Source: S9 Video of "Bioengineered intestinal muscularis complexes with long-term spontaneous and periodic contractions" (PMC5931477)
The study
The authors isolate intestinal muscularis cells (a mixed population from the smooth muscle layers) from 3 to 7-day-old wild-type C57BL/6 mice, culture them in a serum-free "muscularis medium", and use drugs aimed at smooth muscle cells, interstitial cells of Cajal or neurons to test what each contributes to contractile activity.

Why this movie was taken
It is one of the tests aimed at smooth muscle. Non-GFP cells at day 28 of culture are filmed in phase contrast (greyscale, no fluorescent marker) before and after 100 µM sodium nitroprusside (SNP), a nitric oxide donor. Single panel, two parts in sequence showing the same spot: before (00:00–01:00, labelled "Before" in the opening frame) and after SNP (01:00–02:00). Both parts play in real time, but the film is not continuous: the methods give a 3 min incubation with SNP at 37°C between them. Filming was at room temperature (22–25°C). The black arrow marks the cell cluster chosen for intensity measurement. Magnification 40x; no scale bar visible in the frames supplied.

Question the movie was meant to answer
Does SNP change the movement of the cell clusters, and if so, how and where?

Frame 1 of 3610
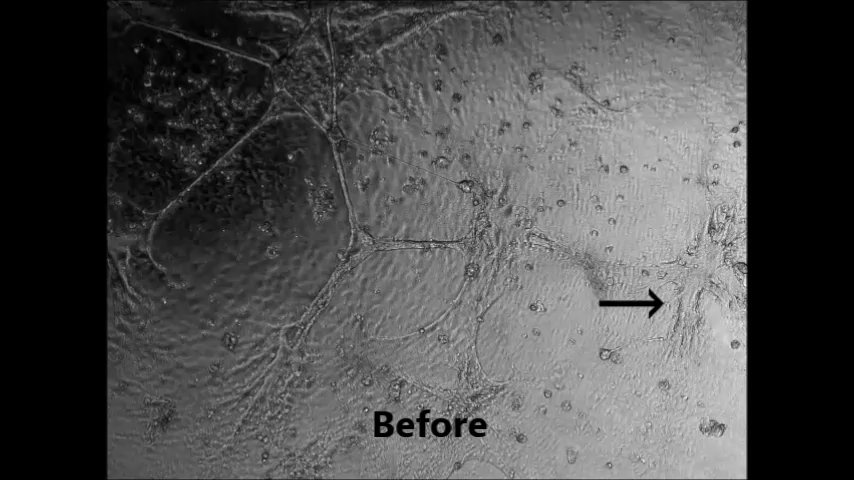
After 28 days in culture, the dispersed intestinal muscularis cells have rebuilt a network: dense multicellular clusters are joined by straight or arching cords, over a flatter cell layer dotted with rounded cells or debris. The straight cords and smoothly curved edges between anchor points suggest the tissue carries tension, probably because contractile cells have pulled together and bundled. Phase contrast cannot tell smooth muscle, interstitial cells of Cajal (ICC), neurons, glia and fibroblasts apart, so a thin cord could be muscle, neurite or both.

In the intact gut, ICC generate slow waves that spread electrically to smooth muscle. Depolarisation opens L-type calcium channels, and calcium-calmodulin activates myosin light chain kinase, so myosin pulls on actin. Enteric neurons tune this, and inhibitory ones release nitric oxide.

SNP supplies nitric oxide directly, bypassing the nerves. It activates guanylyl cyclase, and the resulting cGMP, through protein kinase G, lowers calcium and promotes myosin dephosphorylation, which should relax the muscle. ICC also respond to nitric oxide, so a change in rhythm could arise in the pacemaker as well as in the muscle.

This is the undrugged baseline. The arrowed cluster has strands radiating into its surroundings, well placed to tug on them, but one frame cannot show whether it is contracting.

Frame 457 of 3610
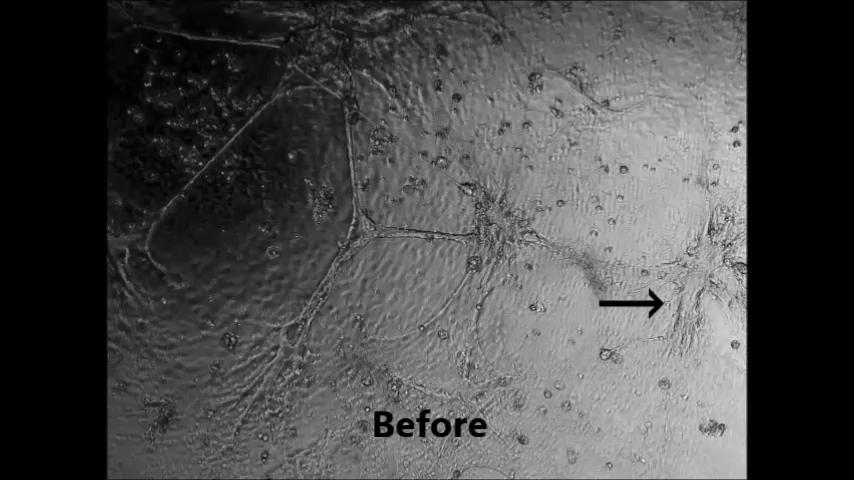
The cultured muscle is contracting rhythmically on its own before any drug is given. The arrowed cluster beats six times in these 15 s, about once every 2.6 s: its splayed strands snap into a compact star, hold for roughly a second at half height and spread again, straightening the strand from the neighbouring rounded cell each time. Tissue at the margin opposite the arrowed cluster beats at nearly the same rate.

Other parts are less regular. The diagonal cord that ends in a splayed fan shortens within the first second and drags the three-way junction toward it. The central cluster gathers at about 2, 5 and 8 s, pulling the junction its way, then rests until 14.9 s, when it and the upper cluster draw in together. The lower hub gathers at about 3, 8.5 and 11 s. Rounded cells on the surrounding layer stay put, so these are local forces carried along the cords.

Shortening in about half a second with slower release fits phasic calcium-driven actomyosin contraction, not cell migration. Steady beats beside intermittent ones suggest several pacemaking sites, though whether ICC or muscle sets the timing is not visible.

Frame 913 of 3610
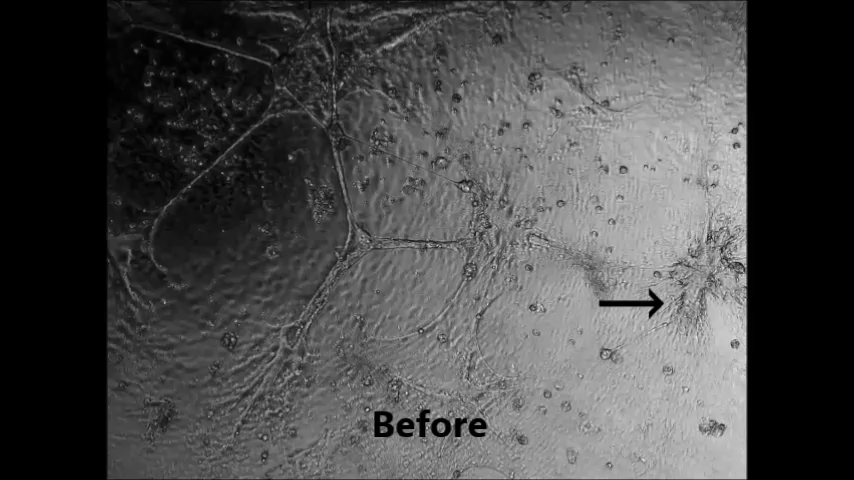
The clusters keep separate schedules, so the network is not beating as one muscle. The arrowed cluster contracts six more times, still every 2.6-2.7 s, and its compact star at 30 s is simply the latest of these beats. The central cluster contracts at 17.5, 20, 22.5, 25 and 28 s, opening fully after most beats, so it cycles instead of holding a contraction. The lower hub fires at about 16, 22, 24.5 and 27 s, sometimes missing a turn.

The upper cluster is much slower: it releases its 15 s contraction by about 18 s and pulls once more from 24.4 s, relaxing over some 4 s. Between those pulls the diagonal cord ending in the fan shortens at about 18.2 s and hauls the junction away from the upper cluster for nearly 2 s, stretching that slack tissue. The junction's movement is thus a tug-of-war between active bundles, and a cord can itself be contractile.

Similar periods with drifting phase suggest separate or weakly coupled pacemakers. The longer pulls of the upper cluster could mean more prolonged calcium entry or slower myosin dephosphorylation, but neither is seen here.

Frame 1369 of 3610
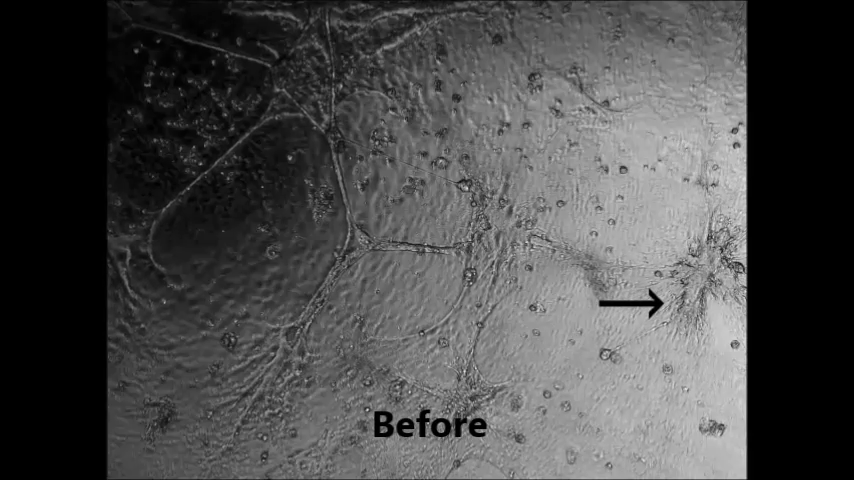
The arrowed cluster remains the steadiest beater in the network, contracting six times between 30 and 46 s at intervals of 2.3-2.7 s and opening fully between beats. Its compact shape at 45.6 s is the sixth of these brief beats, so it is not holding a sustained tone.

The central cluster beats in step with its earlier rhythm at 30.5, 33, 36, 38 and 41 s, then falls silent. The lower hub contracts at about 33, 36, 39 and 45 s. Its last contraction comes while the central tissue is quiet, so its own pull is clearest: its fibres gather into a dense knot within about half a second, tighten the strand from the central tissue and draw the cells on that strand toward it. The upper cluster and the diagonal cord to the fan stay relaxed.

The lower hub's longer gaps are about twice its shorter ones, as if beats were skipped. That could mean a pacemaker still cycling while some beats fail to reach contraction threshold, but no electrical or calcium signal is recorded. The central pause leaves the neighbouring rhythms running, which supports weakly coupled local rhythms.

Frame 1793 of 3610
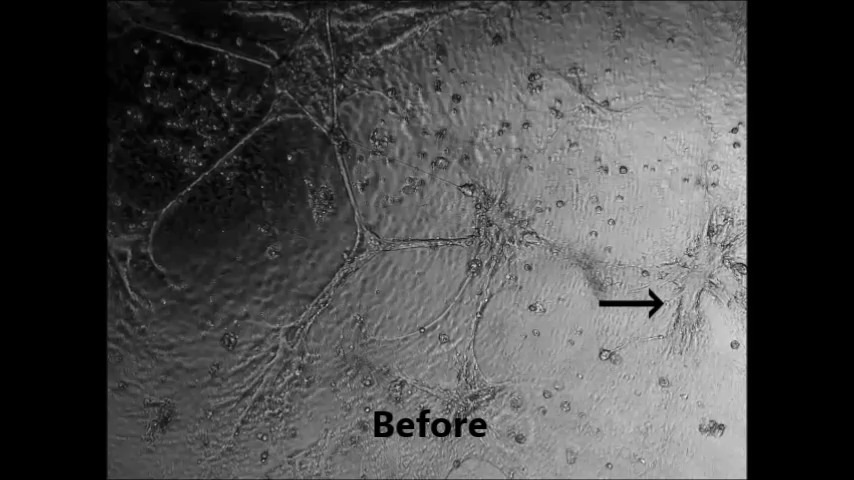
The arrowed cluster keeps its regular beat to the end of the baseline, contracting five times more, at about 48, 50.5, 53, 56 and 58.5 s. In each cycle it tightens, then its strands fan out and the strand from the neighbouring rounded cell slackens into a curve. Over the whole baseline minute it beats 23 times without missing one, near 23 per minute. For comparison, contractions in the isolated mouse small intestine run at about 37 per minute within their bursts (PMC7817771), so this slower rate could reflect the cool filming, the culture, or both.

The central cluster ends a pause of about 9 s and contracts at 51, 53.5, 57 and 59.5 s, drawing the cord junction toward it. The lower hub gathers at 50.5, 53.5 and 59.3 s. At about 50.5-51 s the arrowed, lower and central clusters contract almost together, but they drift apart again, so this could be coincidence. The upper cluster stays quiet, having pulled only twice in the minute.

Each release probably reflects calcium removal and myosin phosphatase undoing light-chain phosphorylation, with elastic recoil. Because every cluster opens between beats, an open shape after the drug would not by itself show inhibition; absence of the arrowed cluster's dependable beat would.

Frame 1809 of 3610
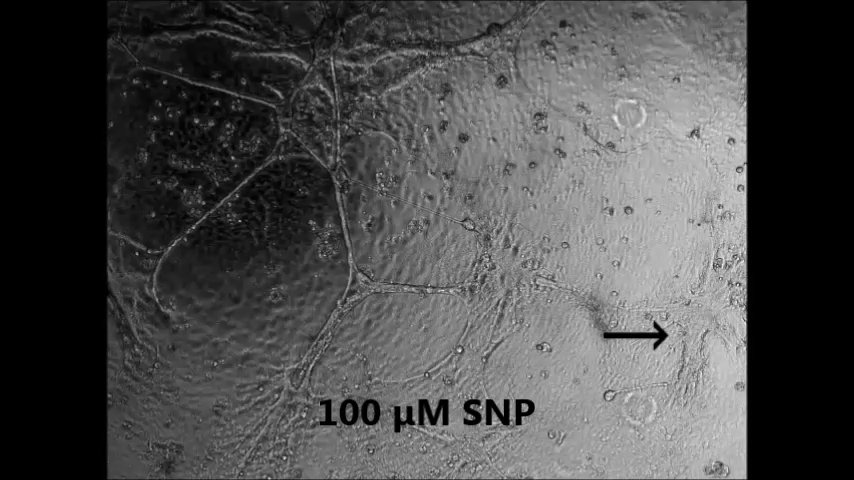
After 3 min in SNP, the contractile tissue starts this second part relaxed: the central cluster, dense at the end of the baseline, is now loose, with separated fibres and an open middle. The whole field has shifted since the culture was repositioned, but relative to the stationary rounded cells the cord junction has returned to about its between-beat position, so the central tissue has released its last pull. The lower hub no longer shows a dense knot, though the label partly hides it. The arrowed cluster is spread and lies slightly beyond its own between-beat shape, about 7% longer from tip to tip. That would fit loss of some standing tone as well as loss of beats, although the changed focus makes so small a difference uncertain.

This fits nitric oxide acting through cGMP to lower calcium and dephosphorylate myosin; in mouse gastric muscle SNP does reduce myosin light-chain phosphorylation (PMC4530952). The surviving cords show that the network itself is intact. However, every cluster also opened between beats at baseline, and the release fell in the unfilmed gap, so these first moments cannot yet show whether contractions have stopped.

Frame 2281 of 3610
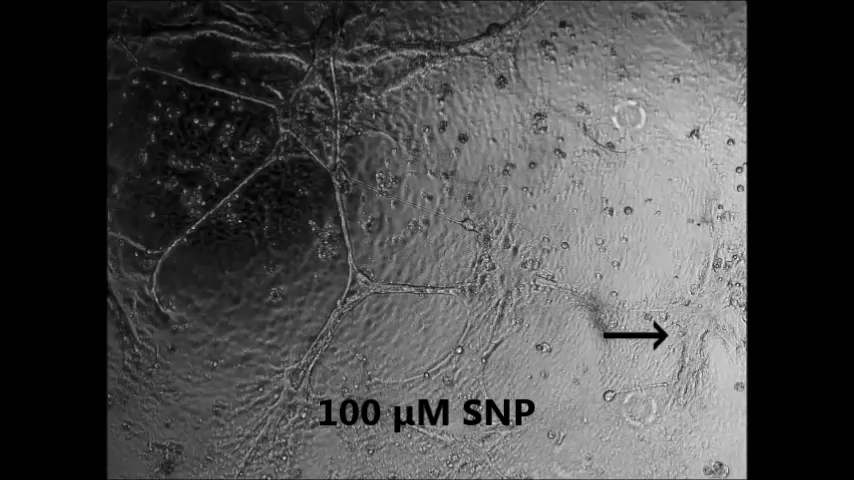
The network has gone mechanically quiet in SNP: from about 60 to 76 s no cluster contracts. The central tissue keeps its open middle, the upper cluster stays extended, and the cord junction and the arrowed cluster's splayed strands hold their positions. The arrowed cluster gives the clearest evidence, because before the drug it beat every 2.6-2.7 s without a miss and should have contracted about six times here. The central cluster's silence already exceeds its longest baseline pause of about 9 s. The upper cluster says little, since it rested for half a minute at baseline.

Clusters with independent rhythms falling silent together suggests a shared influence, probably cGMP-protein kinase G limiting calcium rises and favouring myosin dephosphorylation, in muscle, ICC or both. The cords remain straight, so passive tension or some steady tone may persist. Handling could also contribute, as this movie has no vehicle control; cool filming alone is a weak explanation, because the baseline was filmed cool too.

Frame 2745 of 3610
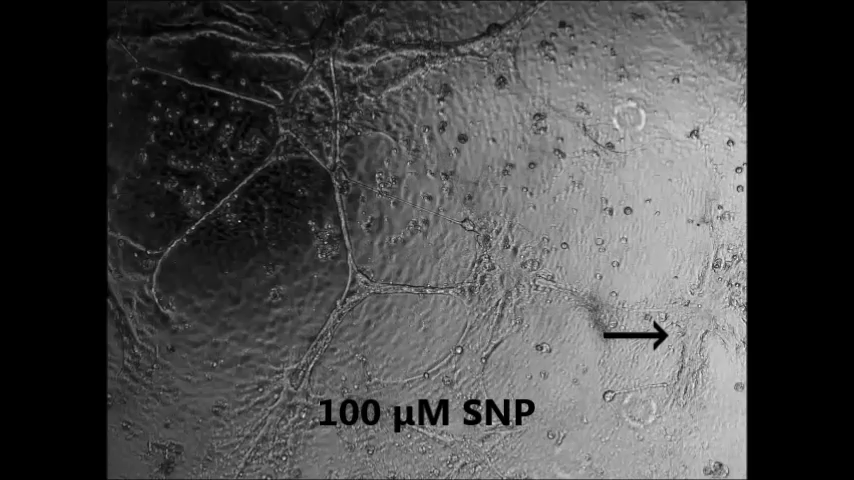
The muscle network stays quiet from about 76 to 91 s. The upper cluster remains extended, the central tissue keeps its open middle, and the cord junction holds its place among the stationary rounded cells, so no cluster is pulling on another. The silence now spans about 31 s, in which the arrowed cluster would have beaten about twelve times at its baseline rate and the central cluster several times even allowing for its pauses. A chance pause in both is therefore very unlikely. The upper cluster, which pulled only twice before SNP, is still within its ordinary resting time.

No recovery is visible, which fits SNP still supplying nitric oxide and probably keeping cGMP high enough to outpace its breakdown by phosphodiesterases. The cords neither sag nor retract further, so the tissue's resting mechanical balance appears steady while its phasic contractions are absent. Stillness alone cannot show whether the block lies in muscle, ICC or both.

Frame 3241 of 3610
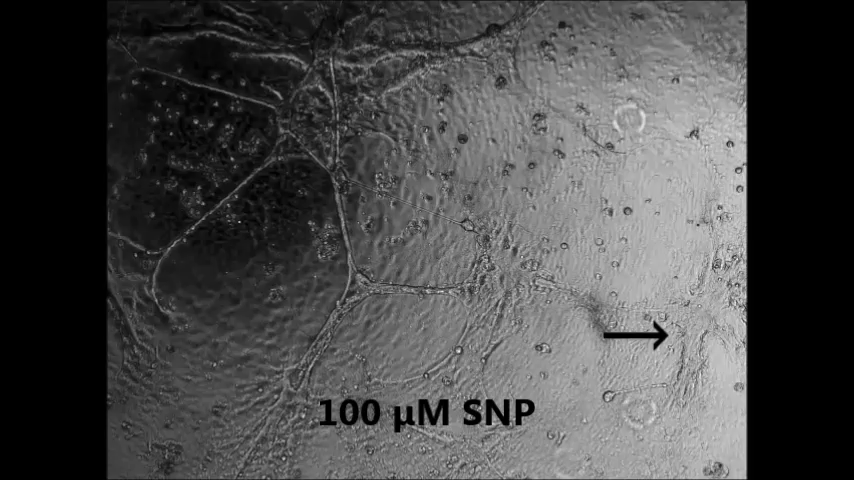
The muscle network remains quiet from about 91 to 108 s, with no visible contraction or recovery. The arrowed cluster's strands have now stayed splayed for about 48 s in SNP, a time in which it would have made about 18 beats at its baseline rate. The lower hub, partly behind the label, used to tug the strand from the central tissue at each contraction, and that strand's exposed upper part is also motionless.

The central tissue keeps its open middle and the upper cluster stays extended, while the cord junction and the strand from the rounded cell to the arrowed cluster hold their positions. Pulling has therefore not shifted to another part of the network. Continued nitric oxide release probably keeps cGMP-protein kinase G signalling active, limiting calcium rises and favouring myosin dephosphorylation. The intact, straight cords argue against gross detachment, but without washout the movie cannot show that the quiet is reversible, or exclude lost viability.

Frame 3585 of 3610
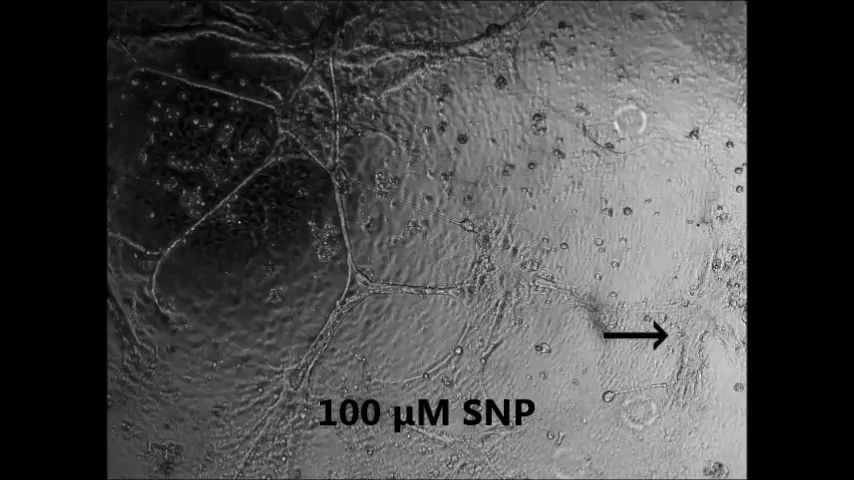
The muscle network stays still to the end, from about 108 to 119.5 s, with no visible contraction or recovery. The central tissue remains open, the upper cluster extended, and the arrowed cluster's strands splayed. The quiet therefore spans nearly the whole minute filmed in SNP, whereas every one of these clusters contracted during the baseline minute, the arrowed one 23 times.

For the movie's question, the change is a field-wide loss of visible phasic contractions without a shift in which cluster pulls. In the arrowed cluster any surviving rhythm would have to be slower than about one beat per minute; the upper cluster, with only two baseline pulls, is judged less securely, as is the lower hub behind the label. Nitric oxide probably acts through cGMP-protein kinase G to keep calcium and myosin phosphorylation below what contraction needs. The cords still hold their tensioned shape, so cell-matrix anchorage and perhaps some tone survive. Because ICC also respond to nitric oxide, this stillness cannot by itself separate muscle relaxation from pacemaker silencing.

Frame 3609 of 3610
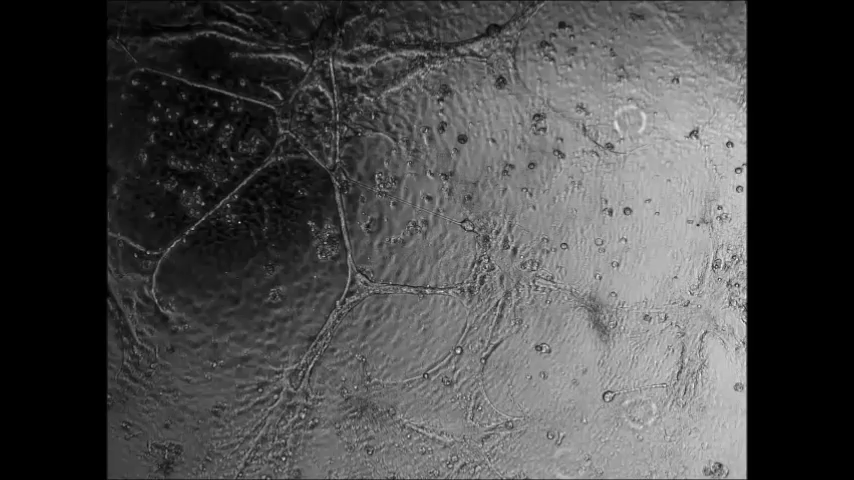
The muscle network ends the film relaxed, with no visible movement from 119.5 to about 120 s. With the label gone, the lower hub can at last be judged: its fibres lie loosely spread with open spaces between them, and a thin strand from the central tissue curves down to it instead of being pulled taut. At the end of the baseline this hub had been gathered and pulling, so the cluster least securely judged now also fits the field-wide loss of contraction.

This is a single late view of the hub, so brief contractions hidden earlier cannot be excluded, although the strands visible above the label showed no tugging. The intact fibres argue that the hub has let go rather than torn away. Nitric oxide signalling through cGMP probably still holds calcium and myosin phosphorylation low here, as elsewhere, but an open shape also occurred without SNP, and no washout tests reversibility.

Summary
After 28 days in culture, intestinal muscularis cells had formed clusters joined by tensioned cords over a flatter cell layer. In the baseline minute they contracted spontaneously. The arrowed cluster beat 23 times, every 2.6-2.7 s, opening fully each time. Tissue at the opposite margin kept a similar beat. The central cluster made 18 contractions at about the same interval but paused for about 6 s (9-15 s) and 9 s (42-51 s). The lower hub beat less regularly, the upper cluster pulled only at about 15 and 24.5 s, and the diagonal cord ending in a fan shortened at the start and near 18 s. Cords passed each pull to their neighbours, yet the rhythms drifted against one another. Such cycles are known to depend on calcium-driven myosin activity and its reversal; ICC or muscle could set the pace here.

After the unfilmed 3 min in SNP, the clusters were open at 60 s and showed no contraction to 120 s, although the network survived. Nitric oxide probably raised cGMP, lowering calcium and favouring myosin dephosphorylation, but no molecular step was seen.

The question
Yes: visible phasic contractions were lost across the field, including in the arrowed cluster, with no shift of activity elsewhere. The arrowed cluster is compact at 1369 but splayed at 1809, 3241 and 3609. One shape proves little, because it also opened between beats; the evidence is about 22 expected beats that never came. The central cluster's silence also far exceeds its baseline pauses. The upper cluster is weak evidence, having rested for half the baseline.

The movie answers clearly that movement stopped, but only partly that SNP caused it. It has one field, no vehicle control or washout, and a gap with warming and handling. In the same study's 10 µM tetrodotoxin movie, a different culture still contracted after drug addition and repositioning, so handling need not silence these cells. One minute is also short: in intact mouse intestine, 1 µM SNP left contractions in bursts with gaps averaging 26 s, some longer just after addition, though that pattern needed nerves (PMC7817771). The lower hub was largely hidden until the end. The movie cannot separate muscle relaxation from ICC silencing; mouse knockouts show that nitric oxide can relax gut muscle through either cell type (PMC3363239).

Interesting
1. Clusters joined by cords beat at nearly the same interval without staying in phase. Similar cells at the same temperature could run alike while electrically separate, with cords carrying force better than excitation. I am confident of the drift, less of the cause. Calcium imaging, gap-junction staining and cutting cords would test it.

2. Some clusters never missed a beat, while the lower hub's longer gaps were about twice its shorter ones, and the upper cluster's rare pulls lasted about 3 s at half height against about 1 s in the arrowed cluster. The pacemaker may keep running while some cycles fail to reach contraction threshold, and cell composition may differ between clusters. Confidence is moderate for the pattern, low for the cause. Calcium imaging with motion tracking, then staining for muscle, ICC and neurons, would distinguish these.

3. In SNP the arrowed cluster lay slightly beyond its between-beat shape, about 7% longer, and the strand from the rounded cell looked straighter. SNP may remove standing tone as well as beats, the lengthening cluster having shifted the strand's end; refocusing or remodelling in the gap could also explain it. Confidence is low. Filming the gap, laser-cutting the strand, and traction measurements with SNP, vehicle, a guanylyl cyclase blocker and washout would test it.

